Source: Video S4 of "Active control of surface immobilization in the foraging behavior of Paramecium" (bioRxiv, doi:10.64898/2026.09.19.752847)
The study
The authors film the ciliate Paramecium tetraurelia (strain 51), a single-celled swimmer that feeds on bacteria, and ask why and how it sometimes stays still on surfaces. They use long-term tracking, changes of medium, drugs, mutant strains, high-speed imaging and flow simulation.

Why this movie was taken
It is part of the basic description of untreated behaviour. Growing cells (n = 55 in the experiment) are in a drop of their own bacterized culture medium between two glass slides 520 µm apart, filmed whole at low magnification (0.5x objective, 20 frames per second, no fluorescence or stain) and tracked for two hours. This is the series of computed background images, not the raw film: each is an average over about 15 s, so cells that stay in place longer than that appear in it, while swimming cells are removed and analysed separately. Single panel; no printed clock or scale bar. Camera pixels were 5.06 µm, but whether the movie was resized, and how much of the two hours it covers, is not stated.

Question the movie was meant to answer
Do cells in the drop stay still, and if so how many, where and for how long?

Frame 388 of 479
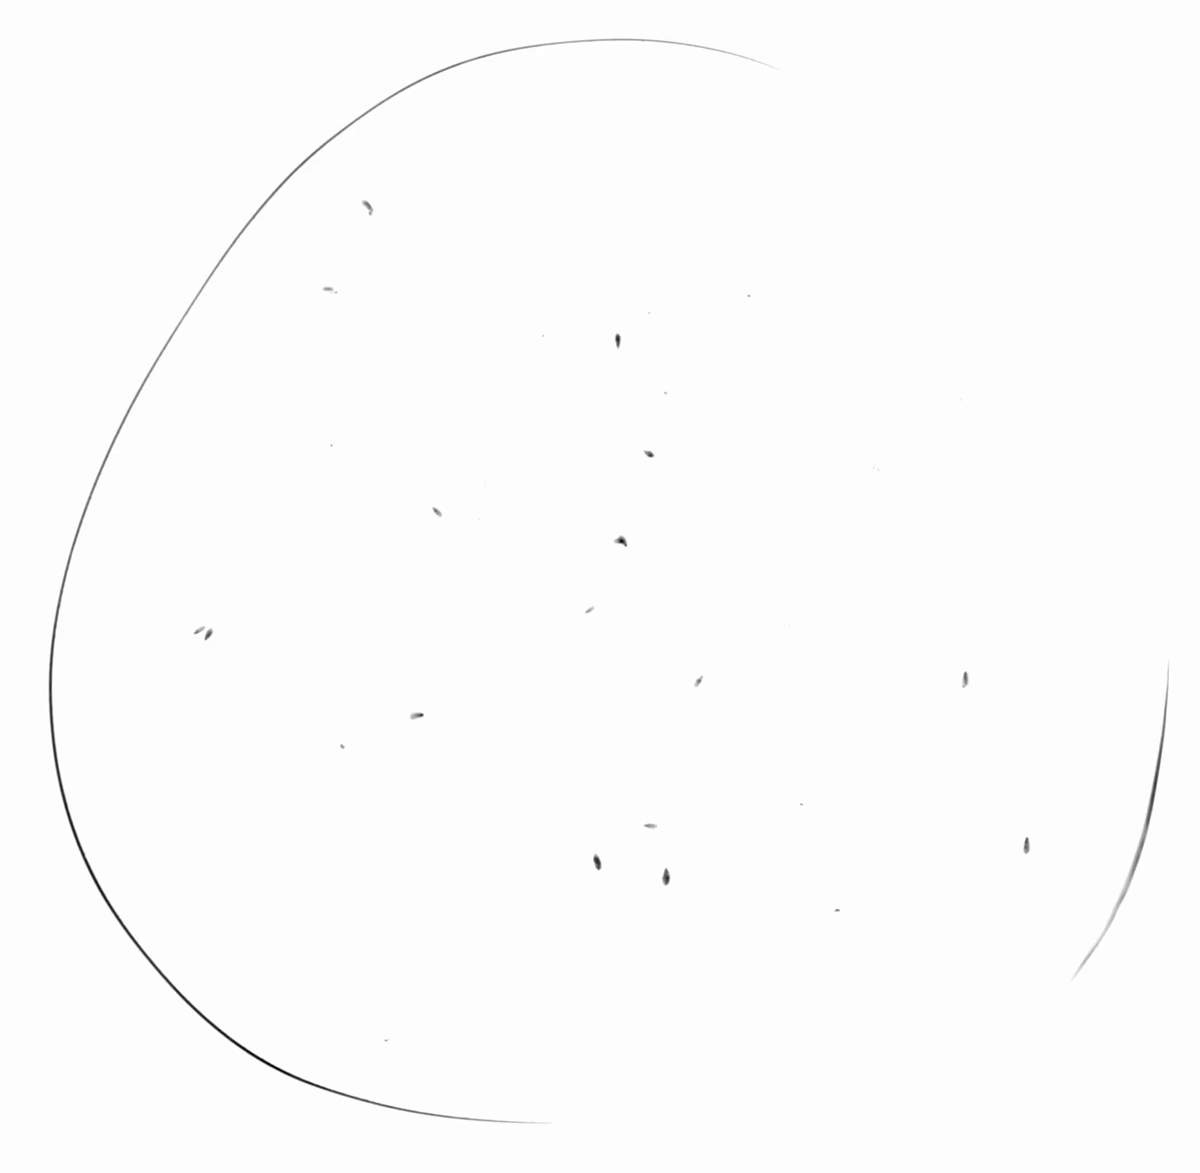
Each dark spindle is probably one Paramecium that has stopped swimming long enough to register in a roughly 15 s average. The cell, known to be about 120 µm long, is covered by thousands of cilia whose coordinated beat drives helical swimming, while denser oral cilia sweep bacteria toward the mouth. Membrane potential and calcium set the direction and vigour of the beat. In other work, paramecia resting against a surface quiet the cilia in contact while the oral cilia keep drawing a feeding current (PMC8208649); neither cilia nor flow can be seen here. The experiment asks how often these untreated cells settle, where and for how long, with food and two glass surfaces available.

At this moment about 15 elongated cells are stationary, roughly a quarter of the 55, so most are presumably swimming and averaged out. The settled cells are scattered through the drop's interior, mostly alone, with one close pair and none lined up along the curved liquid edge. Well-defined dark cells probably held position throughout the window; fainter ones probably arrived, left or shifted within it, and the bent or blunt shapes suggest pivoting or overlap. One image cannot separate resting from death, or show which glass surface holds them.

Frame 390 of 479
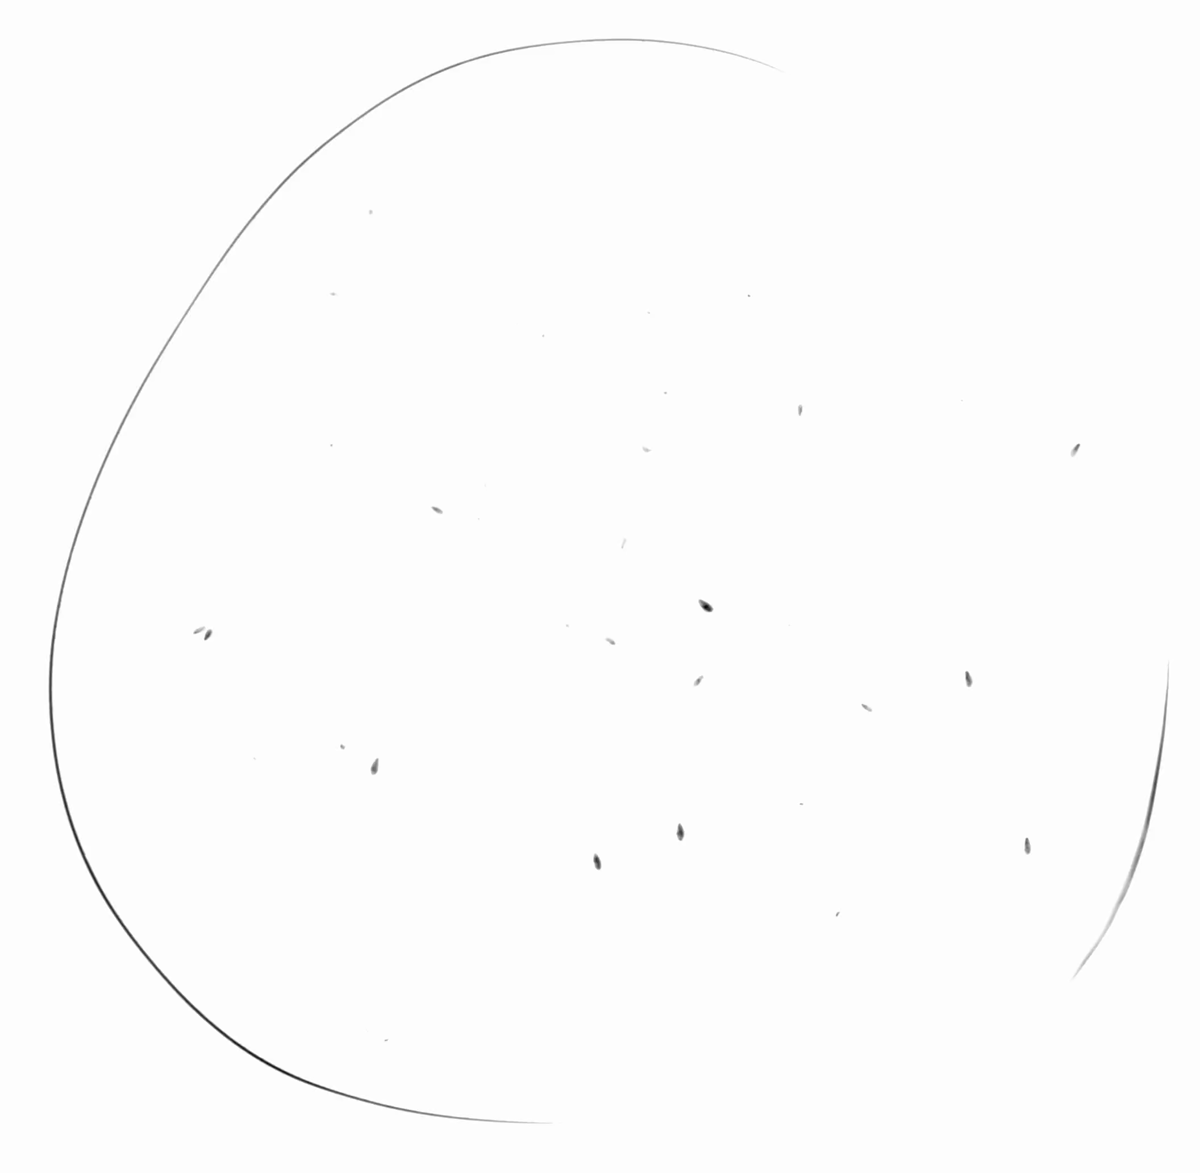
Stopping here is reversible and turns over quickly: many settled cells resume swimming while others stop, and the number at rest stays near 15. If successive averages follow one another, this took about 30 s. Around seven cells hold their places, including the close pair. A similar number have left, among them one of the darkest near the bottom of the drop, and two mid-drop cells have faded to traces. About seven sites are newly occupied, including a sharply defined cell near the centre. The averages cannot show whether a newcomer is a departed cell that moved a short way.

These departures answer the earlier worry about death for the cells that left, though not for those that stayed. Two persistent cells turned slightly in place, and a mid-drop cell drew a V before fading, which fits pivoting about a contact point. Probably each cell's grip is weak enough for a change in ciliary beating to break it, with no drop-wide trigger evident. Settling remains scattered rather than concentrated at the liquid edge.

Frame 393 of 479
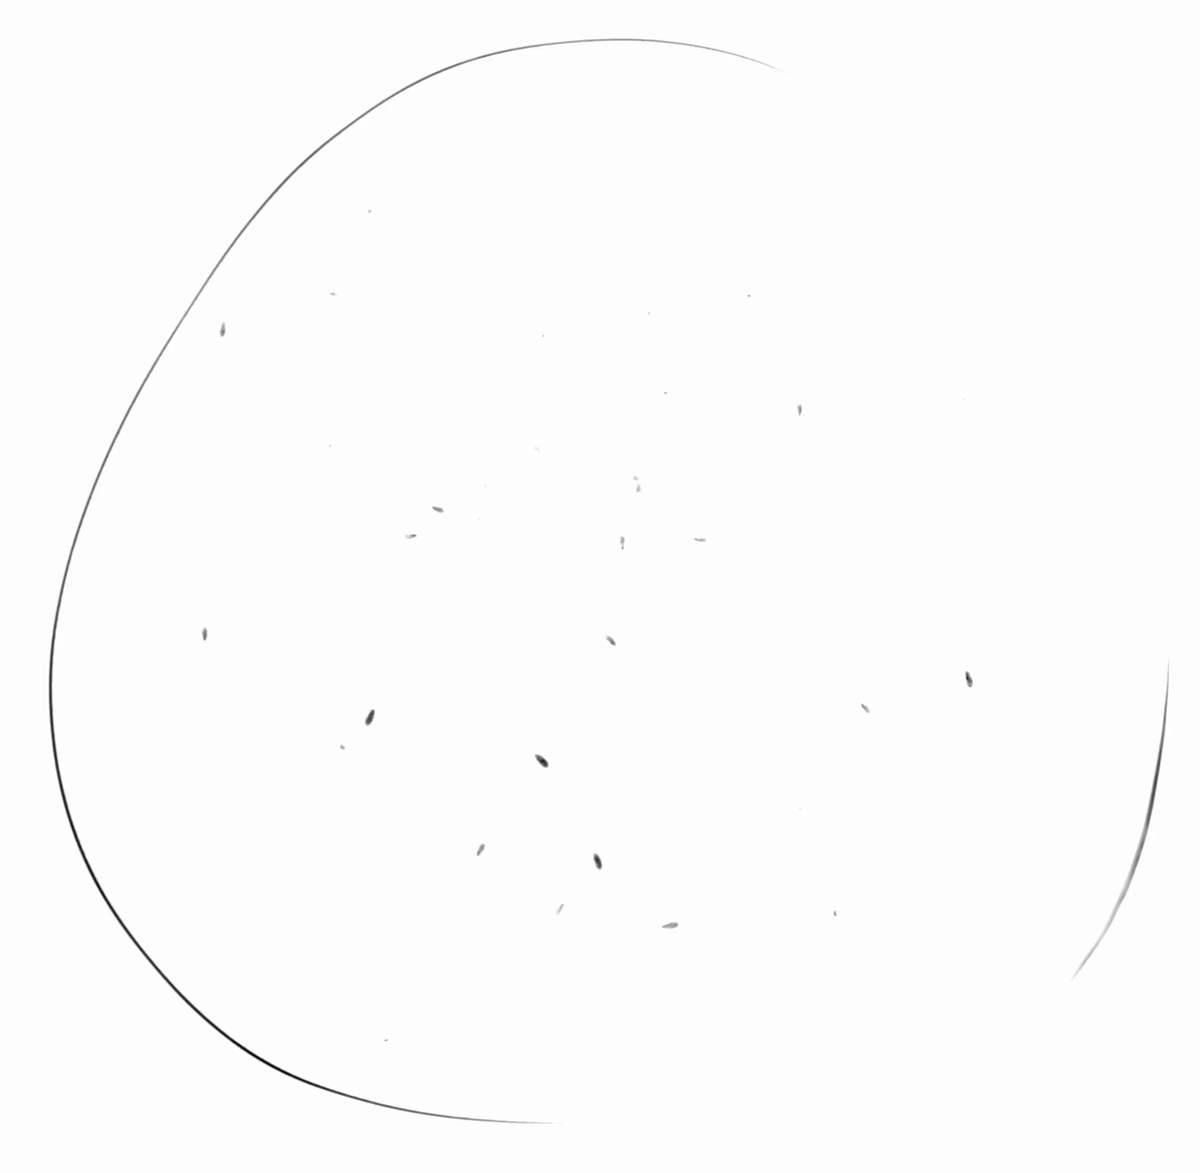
The population keeps a roughly constant number of cells at rest by continual exchange: about eight hold their places over roughly 45 s (if averages are consecutive), about seven leave, and eight or so sites fill, giving 15 to 17 settled cells. Stay lengths differ widely. The very dark central cell was gone by the next average, whereas the dark cell low in the drop kept its place and heading throughout, and its dark neighbour left only in the last interval. A still cell is therefore not necessarily one committed to a long stay.

The close pair has broken up; one partner left and the other turned in place, which argues against a lasting bond such as mating. Departures are staggered, so each cell probably switches its ciliary activity on its own schedule. Two dark newcomers stopped in the final interval; one lies near a recently vacated site and could be that same cell resettling. Another newcomer rests near the liquid edge, but most cells remain in the interior.

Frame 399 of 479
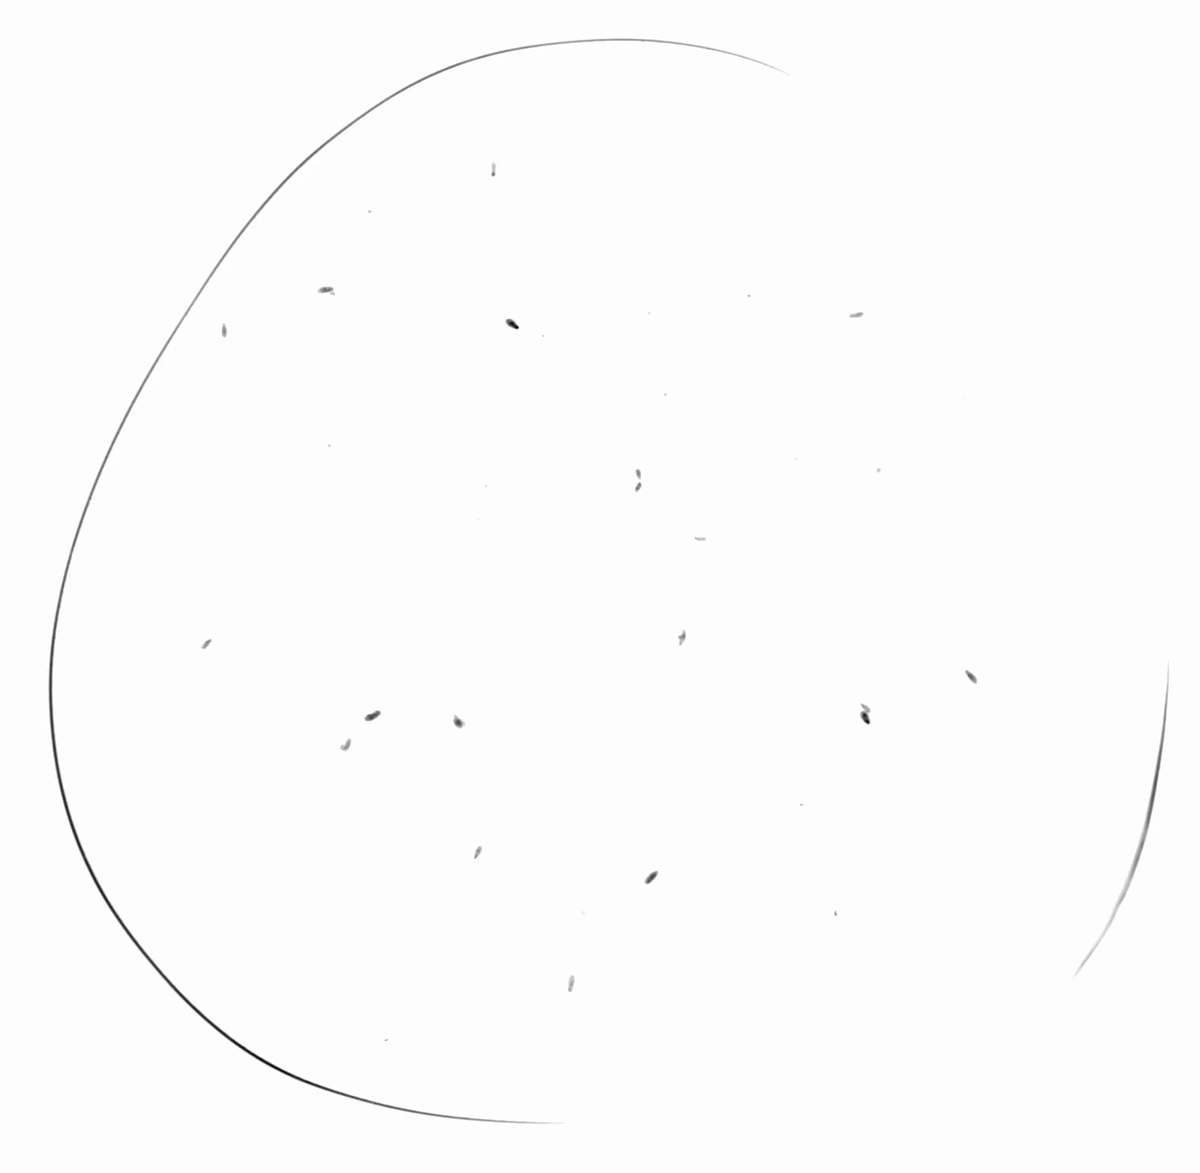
Settled cells are not motionless: several repeatedly turn on the spot, as if held at one point while cilia elsewhere keep beating. Over about 90 s (if averages are consecutive), the dark cell in the drop's left half swings through several headings, once leaving two faint images, yet is sharp again at nearly the same place. A newcomer in the upper drop does likewise. Probably uneven ciliary force or feeding flow rotates an anchored cell, though quick replacement by another cell is possible.

Exchange continues, with roughly 15 to 18 sites occupied. The dark central cell turned, then left within one average; the dark cell low in the drop held longer before leaving, and one soon stopped nearby. A brief mid-drop cluster thinned out, and a newcomer settled beside a pale occupant, so neighbours neither hold nor exclude each other.

One correction: some pale marks keep their shape throughout, so faintness need not mean a partial stay; these could be debris or inactive cells, making the resting count an upper estimate.

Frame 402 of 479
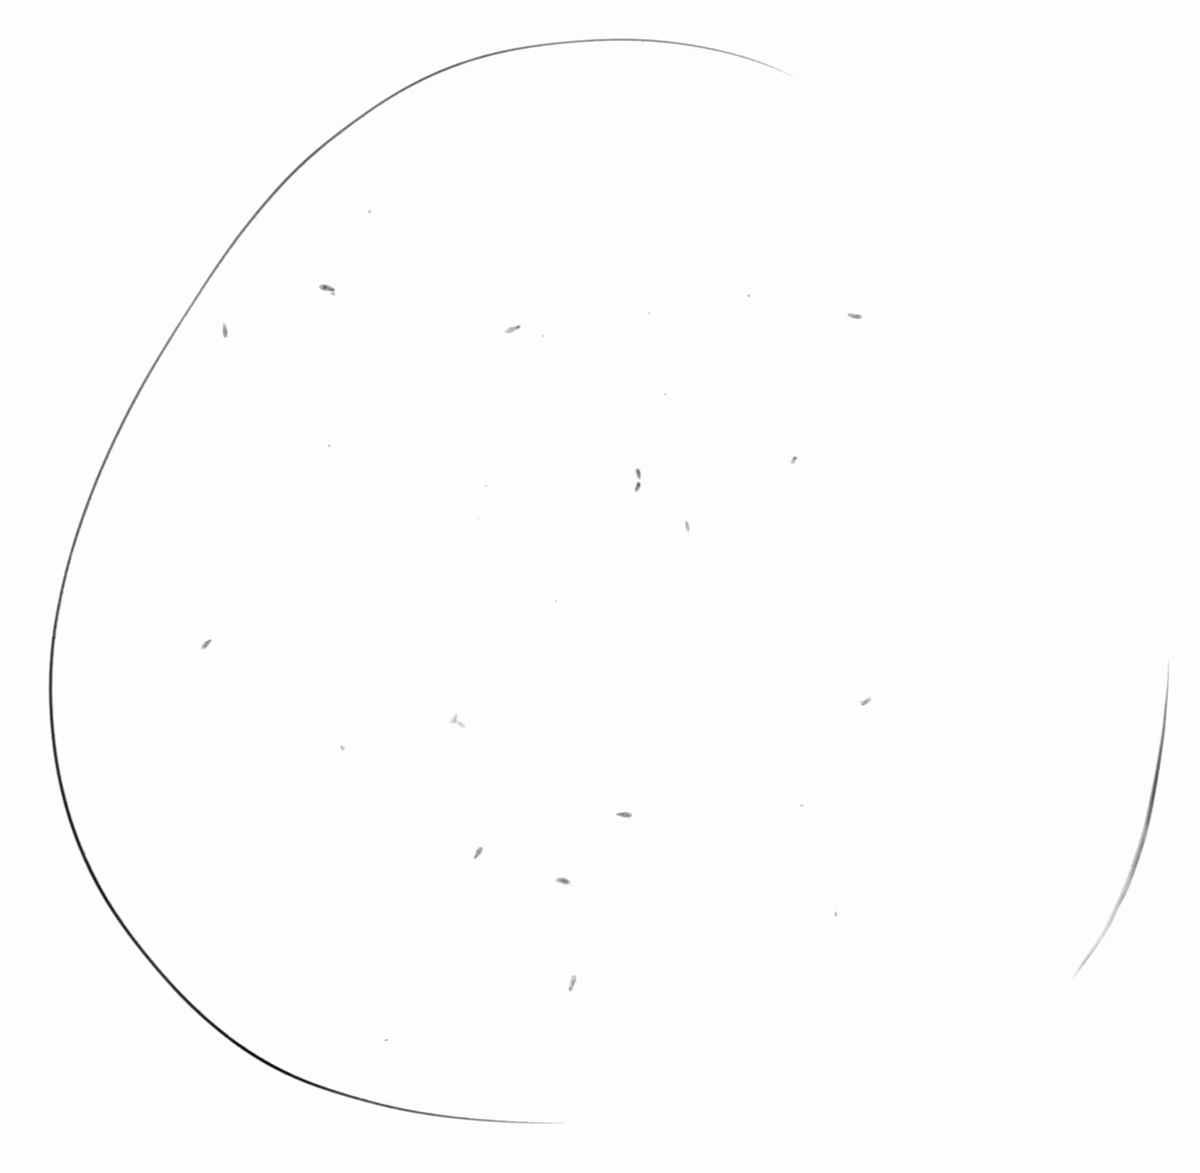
The resting population has lost most of its well-settled cells, but they left one by one over about 45 s (if averages are consecutive). Three left first, including the dark cell low in the drop. The dark cell in the left half then faded out over two averages, while its neighbour kept pivoting before leaving only a two-limbed trace. The upper-drop cell turned too, and ends pale at a new angle. This fits single-cell releases, probably as ciliary thrust overcomes a weak hold, better than a shared stimulus.

Others stopped meanwhile: a lower-drop newcomer first appears as a trace, then sharpens at the same place and heading, as expected if it settled late in one averaging window. Another rests a few body lengths from a vacated site, so a short hop is possible.

About 15 sites remain occupied, but around six, including the mid-drop pair, barely changed; these may be quiet cells or debris, so the steady total partly hides a drop in active settlers.

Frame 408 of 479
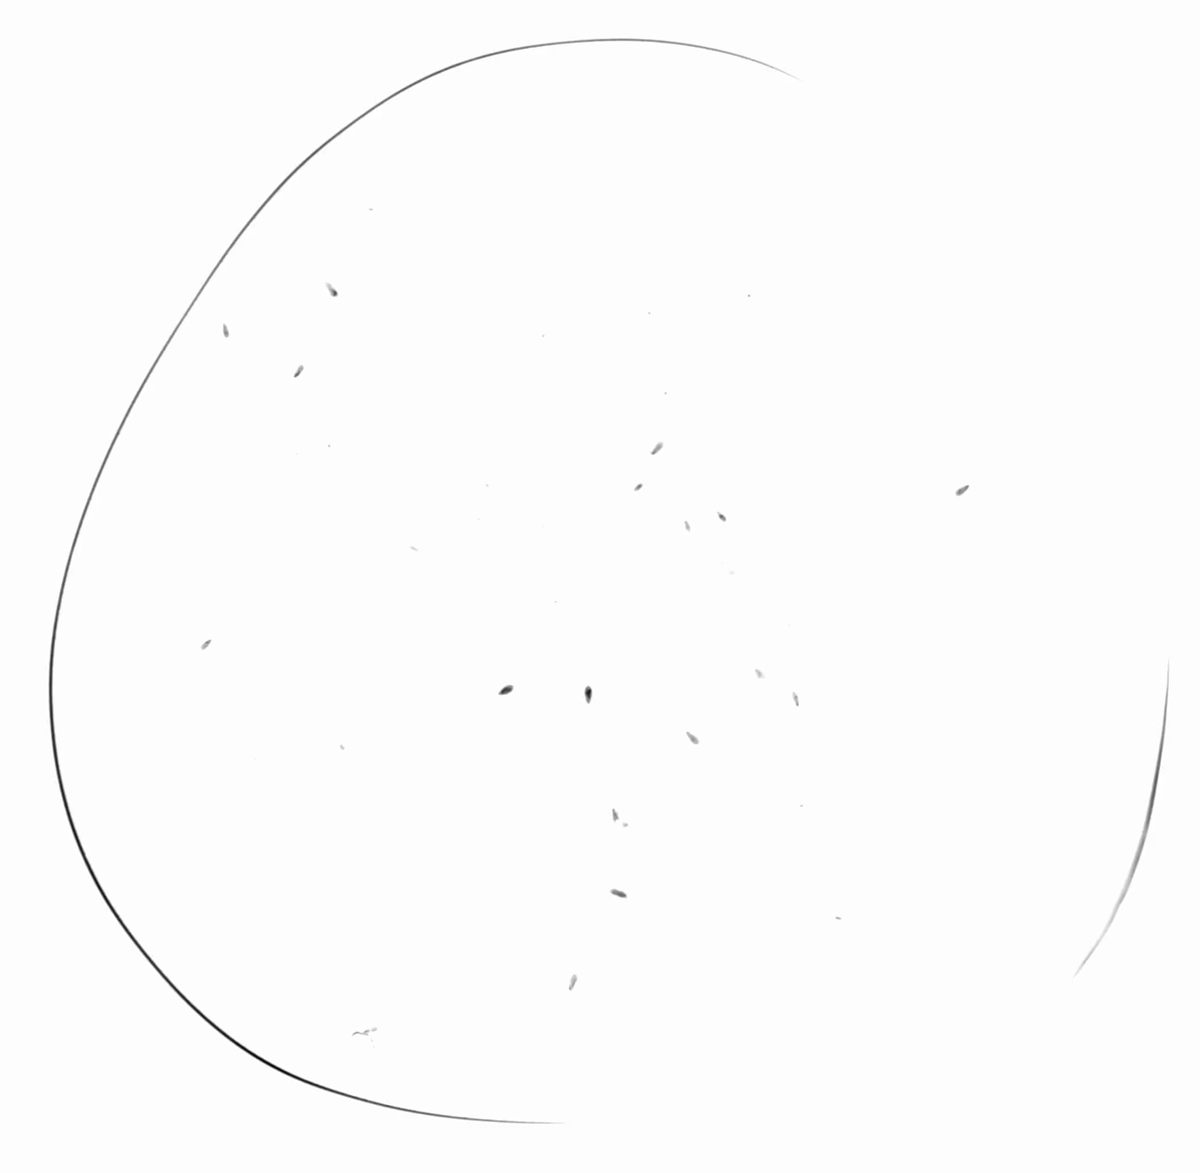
The pool of active settlers refills over about 90 s (if averages are consecutive), reaching roughly 17 occupied sites, as newcomers outnumber the cells that leave. Arrivals are staggered, as expected if each cell switches ciliary activity independently. Two dark central cells stopped near the end; one has already turned in place, while another cell left of centre held for about two averages and then faded.

One lower-drop cell probably shifted twice, by one to two body lengths roughly along its own axis, before holding position for about a minute. Its grip may therefore slip or re-form without a full return to swimming, though replacement cannot be excluded. Its neighbour stays anchored while swinging from nearly horizontal to steep.

One correction: the mid-drop pair was not inert, since one mark disappeared and the other now pivots repeatedly. About four pale marks remain unchanged and are still the best candidates for inactive cells or debris.

